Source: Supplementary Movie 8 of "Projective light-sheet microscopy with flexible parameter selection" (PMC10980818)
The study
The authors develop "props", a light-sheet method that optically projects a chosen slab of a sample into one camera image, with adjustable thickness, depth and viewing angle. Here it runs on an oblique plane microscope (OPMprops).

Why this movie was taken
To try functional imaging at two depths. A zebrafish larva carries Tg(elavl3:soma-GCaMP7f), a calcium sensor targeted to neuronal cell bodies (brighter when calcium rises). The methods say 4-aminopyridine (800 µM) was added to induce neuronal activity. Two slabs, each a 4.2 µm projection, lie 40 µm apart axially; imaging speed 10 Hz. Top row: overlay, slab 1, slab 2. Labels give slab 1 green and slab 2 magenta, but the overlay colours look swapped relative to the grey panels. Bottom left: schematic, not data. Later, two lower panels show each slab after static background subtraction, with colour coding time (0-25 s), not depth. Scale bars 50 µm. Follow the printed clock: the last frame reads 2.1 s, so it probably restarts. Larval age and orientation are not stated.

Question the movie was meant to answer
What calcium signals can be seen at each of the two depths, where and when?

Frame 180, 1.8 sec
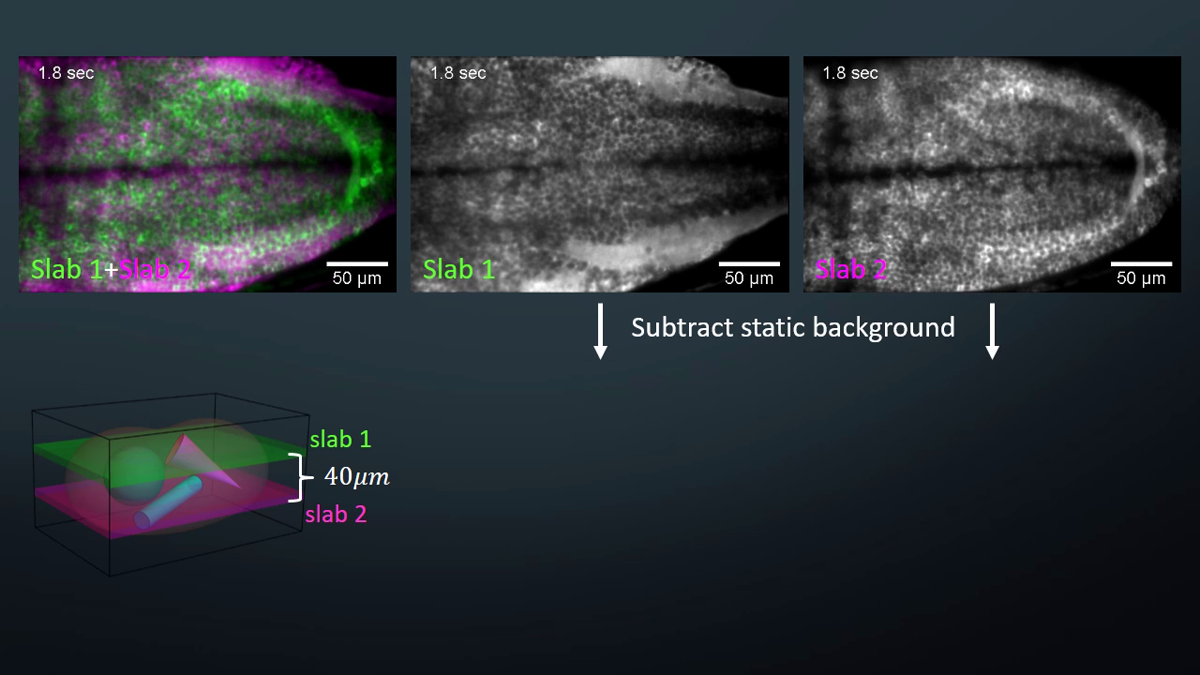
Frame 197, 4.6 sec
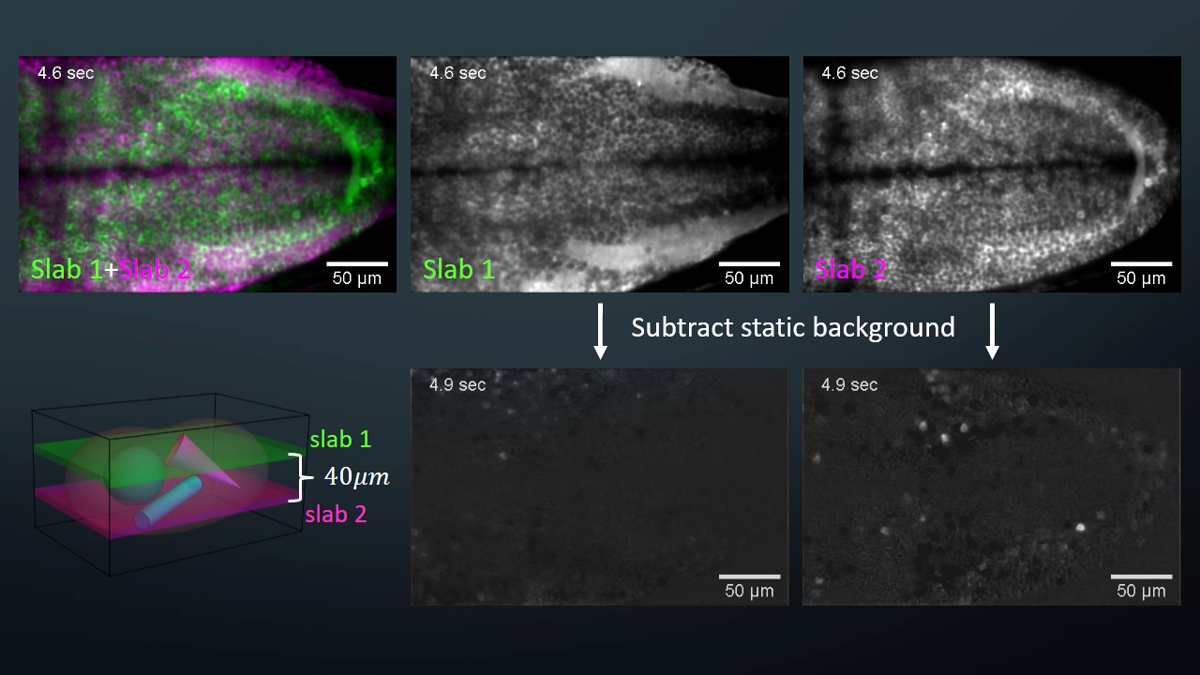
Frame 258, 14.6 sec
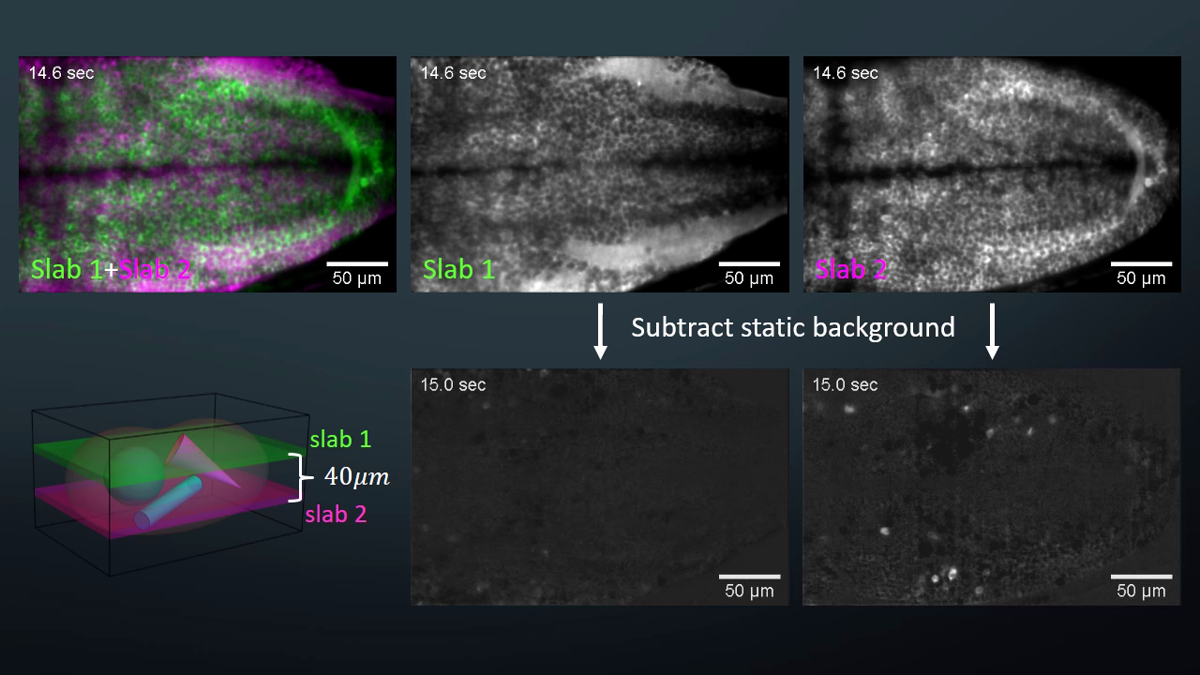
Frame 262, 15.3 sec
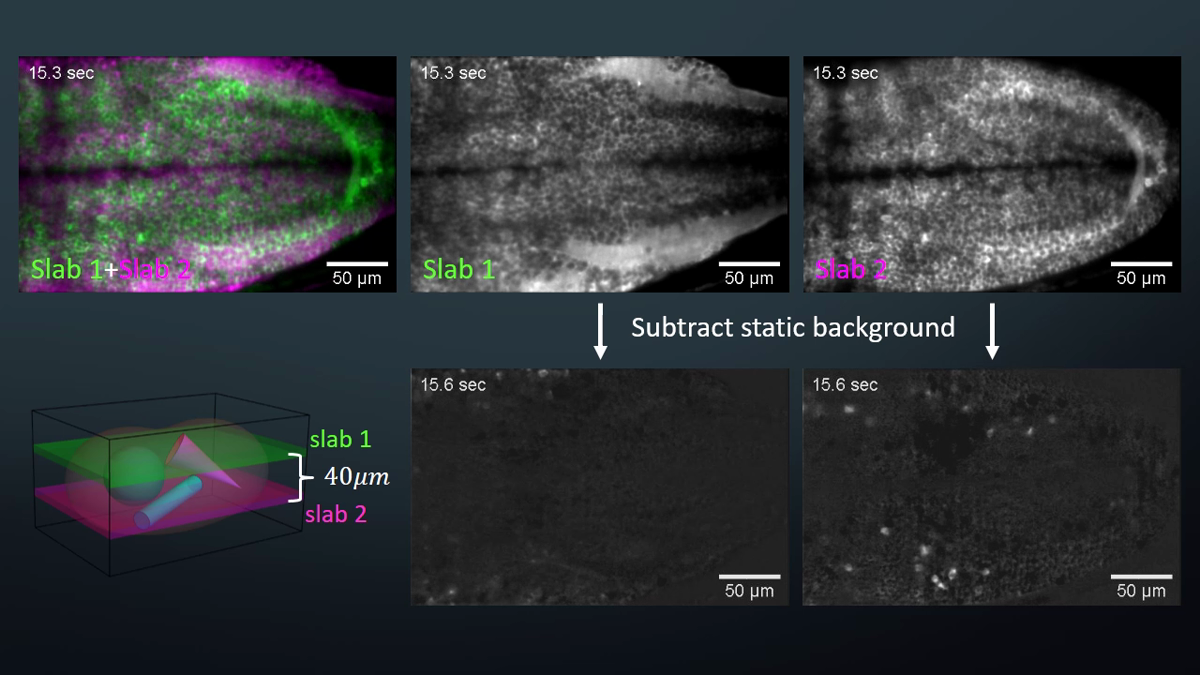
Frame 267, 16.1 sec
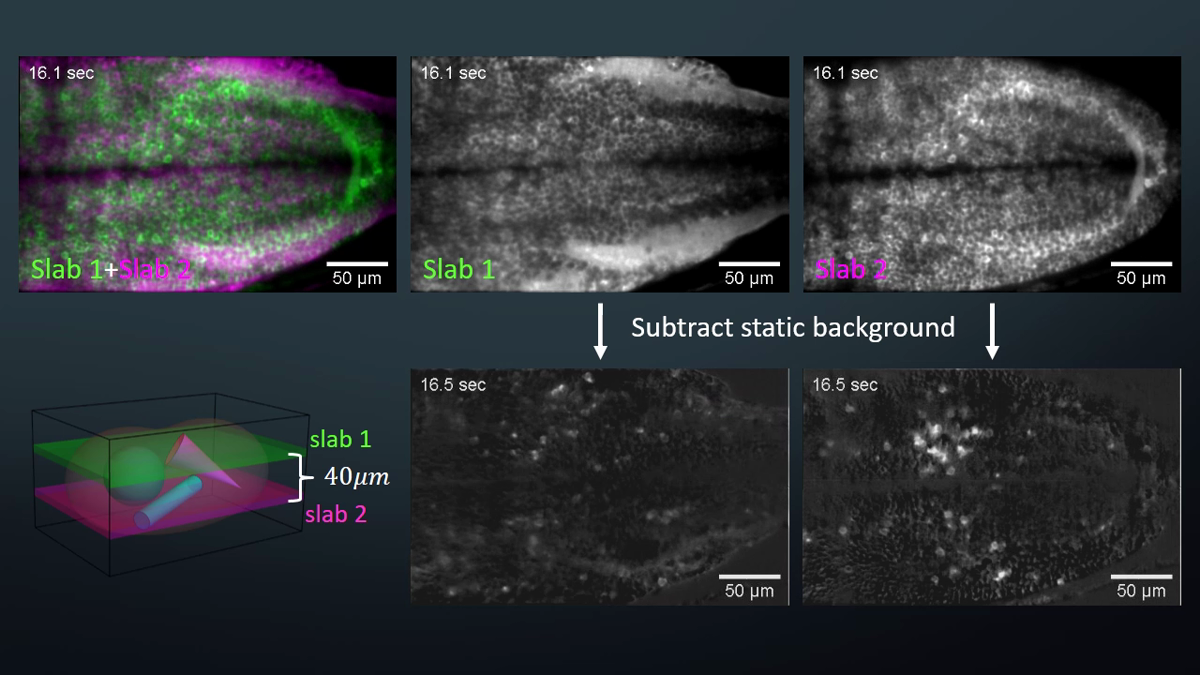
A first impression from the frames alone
Activity passes from one hindbrain-like half to the other, and the half that goes most quiet then hosts the strongest burst. Seen: after subtraction, one half leads at 4.4-7 s, both are active at 9-11.3 s, and the opposite half leads at 13.5-15.6 s. By then a continuous patch of the first half lies below its reference. By 16.5 s that same patch contains the brightest compact burst. Known: crossed inhibitory circuits in the zebrafish anterior hindbrain alternate between sides. Inference: the burst could be release or rebound from crossed inhibition, so the dark patch might be true suppression. The alternative is a subtraction reference raised by the burst itself, which would make waiting cells look dark without inhibition. The clusters also overlap in time, so alternation is not strict.

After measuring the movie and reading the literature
Dark patch before burst mostly subtraction artefact
In this drug-treated fish brain the patch that looks silenced before its big burst is dark mostly because the subtracted average already contains that burst; the raw signal there was only 2-3% below its earlier level, and whether any of that small fall is inhibition was not testable.

What could not be tested comes first: one fish, one run, one burst, no block of inhibition, no untreated control. The movie can say how the dark patch arises in the display, not what connects the two sides.

A larva in 4-aminopyridine shows scattered firing in two groups facing each other across the midline. The first reader saw activity pass between sides, a dark patch on the first side, then a burst inside it, and suggested crossed inhibition with rebound.

The change of lead exists in the average. Among 53 pre-burst-active cells, the upper side leads at 4.4-7 s (0.082 vs 0.045) and the lower at 13.5-15.6 s (0.145 vs 0.065), at all five thresholds tried. It is carried by a minority: 9 of 25 upper cells fell and 12 of 28 lower cells rose, while 7 and 6 went the other way. It is one crossover in epochs chosen from the movie, and the sides are not anticorrelated before the burst (r = +0.16).

The dark patch is mostly a product of subtraction. The reference recovered from the movie is 116.7 grey in the patch, matching the whole-run mean of 116.4 and not the pre-burst median of 109.0. The burst raises the reference, so its cells look dark beforehand. With the burst left out of the mean, the deficit drops from 10.1 to 4.0 grey and clearly dark pixels from 1267 to 555 of 1310; against a 6-13 s median 250 remain. Late-only cells elsewhere show the same: 12 of 15 in this slab and 15 of 16 in the other are displayed dark, most with raw signal within 2% of ordinary level. The supplement states that the average of the entire series was subtracted in companion data.

Against a pure artefact, a small decline is real. All 10 burst cells sit at or below their earlier medians, 5 of 10 by more than 2%. The patch drop of 3.3% from its 0-13 s level exceeds all 705 control placements; the 1.7% drop from 6-13 s is matched by 10. The fall begins after an event at 2 s, before the opposite side rises, so decay to rest is likely but inferred. Its -0.68 correlation with the opposite side becomes +0.27 after detrending and -0.05 in first differences. Weak inhibition is not excluded.

The burst is real: +39% at 16.8 s, bilateral at onset, with tissue movement from 15.8 s. A drug-driven discharge with a twitch is the simplest inference. Published alternating circuits have periods near 20 s; 25 s cannot test them. Fig. 3m plots the burst but the paper discusses none of this.

Verdict: lead switch partly confirmed; suppression and rebound unsupported; most darkness an artefact.

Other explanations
1. Crossed inhibition, then rebound or release. For: lead changes sides; residual decline of 1.7-3.3% in 10 of 10 burst cells; raw patch vs lower lateral box r = -0.68 at 4-15.4 s. Against: that r becomes +0.27 after linear detrending and -0.05 in first differences; the decline starts well before the lower side rises; both sides light up together at burst onset. About 6%; not excluded.
2. Antiphase hindbrain oscillator (ARTR/HBO). For: timescale compatible with a published period of about 20 s. Against: one crossover in 25 s, a minority of cells follow it, positive pre-burst correlation, region and orientation not established, drug present. About 8% as a contributor to the lead switch.
3. Chance turnover of sparse active cells. For: per-cell counts 9/25 and 12/28, with 7 and 6 opposite. Against: shuffle p 0.016 and 0.006, though on chosen epochs. The simplest reading of the lead switch, about 65%.
4. 4-aminopyridine population burst with a motor event. For: drug in Methods, bilateral onset with movement, largely upper-side recruitment again at 24.1 s. Against: no untreated control, tail or electrical recording. About 70% for the burst; which came first, movement or burst, is unresolved.
5. Movement or focus drift. Whole-field shift before the burst under 0.1 px; slow axial drift could make part of the remainder, untested. Movement clearly makes the grain at 15.8-16.6 s.
6. Bleaching. Quiet tissue stays at 70.5-72.5 grey with no steady fall: not the cause.

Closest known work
Nearest for the main point: PMC7815594 (passages opened), Vanwalleghem et al.: true negative deviations from baseline occur in zebrafish calcium data. Same: how to read below-baseline signal. Differs: here most of the darkness is set by the reference; what is left is only a note about this movie, not new biology.
PMC10980818 (opened): same recording; no left-right analysis.
PMC4841782 (passages opened): ARTR, lateral GABAergic clusters crossing the midline; contralateral activity falls after a turn. Differs: no drug, behaviour recorded.
PMC5608914 (passages opened): hindbrain oscillator, antiphase, period 19.9 +/- 4.8 s. Differs: 25 s and one crossover cannot test it here.
PMC5529444 (passages opened): light-sheet imaging of 4-AP-treated larvae by region at 1.875 s per volume, citing 800 uM 4-AP activation in hindbrain and spinal cord. Same drug; no left-right cell analysis in the passages read.
PMC6424556 (search entry only, not opened): PTZ seizure imaging with recurrent events.

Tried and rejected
Optical-flow registration raised residuals in nearly all frames sampled, so measurements use unregistered smoothed data with baselines taken before the moving frames. The raw -0.68 patch-versus-opposite correlation was set aside as shared trend. A free exponential over all pre-burst data left residuals within about 0.8 grey apart from +1.8 at 11 s, whereas early-only fits leave a late deficit: the evidence for an extra dip depends on the model. Decay kinetics are not used as proof. My first account called the raw level ordinary; the added placement test shows a small true decline, so that wording was narrowed. Region identity was not settled. The search on subtraction-reference errors found no paper describing exactly this one.

